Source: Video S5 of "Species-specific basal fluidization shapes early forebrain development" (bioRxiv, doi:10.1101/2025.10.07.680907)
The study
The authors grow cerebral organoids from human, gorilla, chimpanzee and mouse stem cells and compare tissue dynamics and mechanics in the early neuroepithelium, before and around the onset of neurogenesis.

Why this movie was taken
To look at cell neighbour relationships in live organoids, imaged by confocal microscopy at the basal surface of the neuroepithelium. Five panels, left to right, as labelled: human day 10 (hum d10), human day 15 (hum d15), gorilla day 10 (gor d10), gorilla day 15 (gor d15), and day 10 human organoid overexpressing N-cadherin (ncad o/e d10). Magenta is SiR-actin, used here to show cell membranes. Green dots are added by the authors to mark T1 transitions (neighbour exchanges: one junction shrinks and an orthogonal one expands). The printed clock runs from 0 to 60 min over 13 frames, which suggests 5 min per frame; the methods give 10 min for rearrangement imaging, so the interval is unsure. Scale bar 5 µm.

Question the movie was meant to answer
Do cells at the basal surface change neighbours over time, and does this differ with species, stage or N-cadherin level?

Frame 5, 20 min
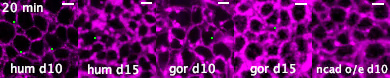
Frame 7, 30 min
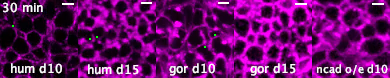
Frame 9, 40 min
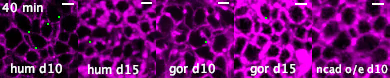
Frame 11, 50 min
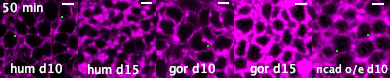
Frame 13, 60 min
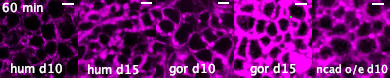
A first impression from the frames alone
Persistent actin-rich peg at a contact that does not resolve. Seen: from about 35 min a compact, actin-rich structure indents the facing edges of the central and right-hand cells. It stays recognisable to 60 min while nearby cells change size, and no clean thin new contact appears. The author mark stays beside it until 55 min. Established: a T1 normally passes through a short-lived vertex and then extends a new contact. Inference: this may be a stalled multicellular vertex held by stable actin, or a thin process or interdigitating protrusion caught between the two cells. In either case the marked event would be a different structure from a planar four-cell exchange.

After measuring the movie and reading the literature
The "peg" is an ordinary cell boundary
In one spot of one gorilla organoid movie, a bright peg that seemed stuck between two cells looks like the side wall of a third cell that was squeezed to a sliver and then widened again.

No depth data or single-cell labels are available, so which cell is which across frame 8 cannot be tested, and this is one event.

The first reader saw an actin-rich peg between the central cell and its right-hand neighbour in the gorilla day 10 panel and suggested a stalled vertex or a trapped process. Something bright and lasting is there: a ridge ending in a spot near (210,43), followed through 6 of 6 frames. It is not explained by repeated frames, whole-panel drift or saturation. But nine spots in that panel last six frames or more, and the other panels have five to ten each.

Earlier frames show what the ridge is. In frames 3-5 a full-sized third cell, C, lies to the right of the central cell A, and the ridge is the A-C wall. As the right-hand cell B moves up, C's median outline falls from about 72 to 18 um2 at frame 8, then recovers to 43 um2 by frame 13. In frames 6-12 a second wall lies just behind the ridge in 55 of 63 pixel rows, against 1 of 49 rows for a single wall used as control. The test fails to separate at frames 5 and 13, when C is wide. Frame 8 is the weak point: the strip is grey and C merges with A in 2 of 12 settings.

Neighbours change. C's contact with the lower cell D goes from a median of 3-5 um in frames 2-6 to about zero from frame 9, though frames 7-8 are not in clean order. A new A-B contact, some 3.5 pixels long, appears in 12 of 12 settings at frame 13, but not reliably at frame 12. So a slow four-cell stage is plausible; a separate peg is not supported, and actin as its cause is untested. An unvetted automatic search gave only four exchanges in this panel per setting, too few to call it slow.

Insertion of another cell is the main rival: Figure 5N shows a small new profile beside a notched cell. A space between cells is less likely.

The authors mark the site as a T1 but give no vertex lifetimes. Methods give 10 min steps, the clock 5, so durations are uncertain twofold.

The nearest published case is gut organoid cells leaving and re-entering the basal plane with rosette-like contacts. Lingering or failed four-way vertices are known in fly tissue and models. This adds one ordinary, poorly resolved example.

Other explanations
1. C leaves the plane and another cell is inserted there, or a daughter reinserts. For: near absence at frame 8; Figure 5N shows a small new profile beside a notched neighbour, a similar look; basal loss and reinsertion is published. Against: walls stay in place through frames 7-9; no pair of daughters seen. About 0.25.
2. The dark wedge is an intercellular space. For: dextran-filled spaces exist at this surface. Against: continuous in place with a full-size cell; C's 43 um2 outline at frame 13 is above the largest gorilla d10 space in Figure S4B, about 25 um2 (different sectioning, so weak). About 0.1.
3. Thin protrusion caught in A. For: hooked look in frames 8-11. Against: second wall behind it; a plain wall in frames 12-13. About 0.1.
4. Stable actin holding a stalled vertex. Four-way meeting is likely, but nothing tests actin as the cause, and similar spots are common in 5 of 5 panels. About 0.05.
5. Oblique cut or focus alone. The grey strip at frame 8 fits a tilted wall; it does not explain the C-D loss. About 0.1.
Rivals overlap, so these do not sum to 1.

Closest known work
Nearest: PMC12324399 (opened), basal plane of mouse intestinal organoids: cells shrink from the basal plane, rosette-like contacts form, daughters reinsert and T1s follow. Same: basal plane, shrink, many-cell contact, regrow. Differs: gut, driven by mitosis; no division seen here.
PMC5703647 (opened): fly notum, reversible exchange; many cells at a four-way vertex fail to exchange. Differs: apical junctions.
PMC11500814 (opened): model; cites many-cell vertices lasting up to 15-40 min. Differs: theory, apical.
PMC8570695 (opened): pseudostratified mouse lung; neighbours change along depth and time.
PMC8995095 (opened): lateral protrusions in chick neuroepithelium; apical, weak match.
Left as new: one example in gorilla neuroepithelium.

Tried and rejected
Duplicates, drift, saturation as causes. A unique persistent actin body: rejected by spot tracking in 5 panels. Single-setting watershed merged C with A at frame 8, so 12 settings are reported. Valley test alone lacked a control; one was added. Automatic delay search: inconclusive. Other movies as controls: wrong view.

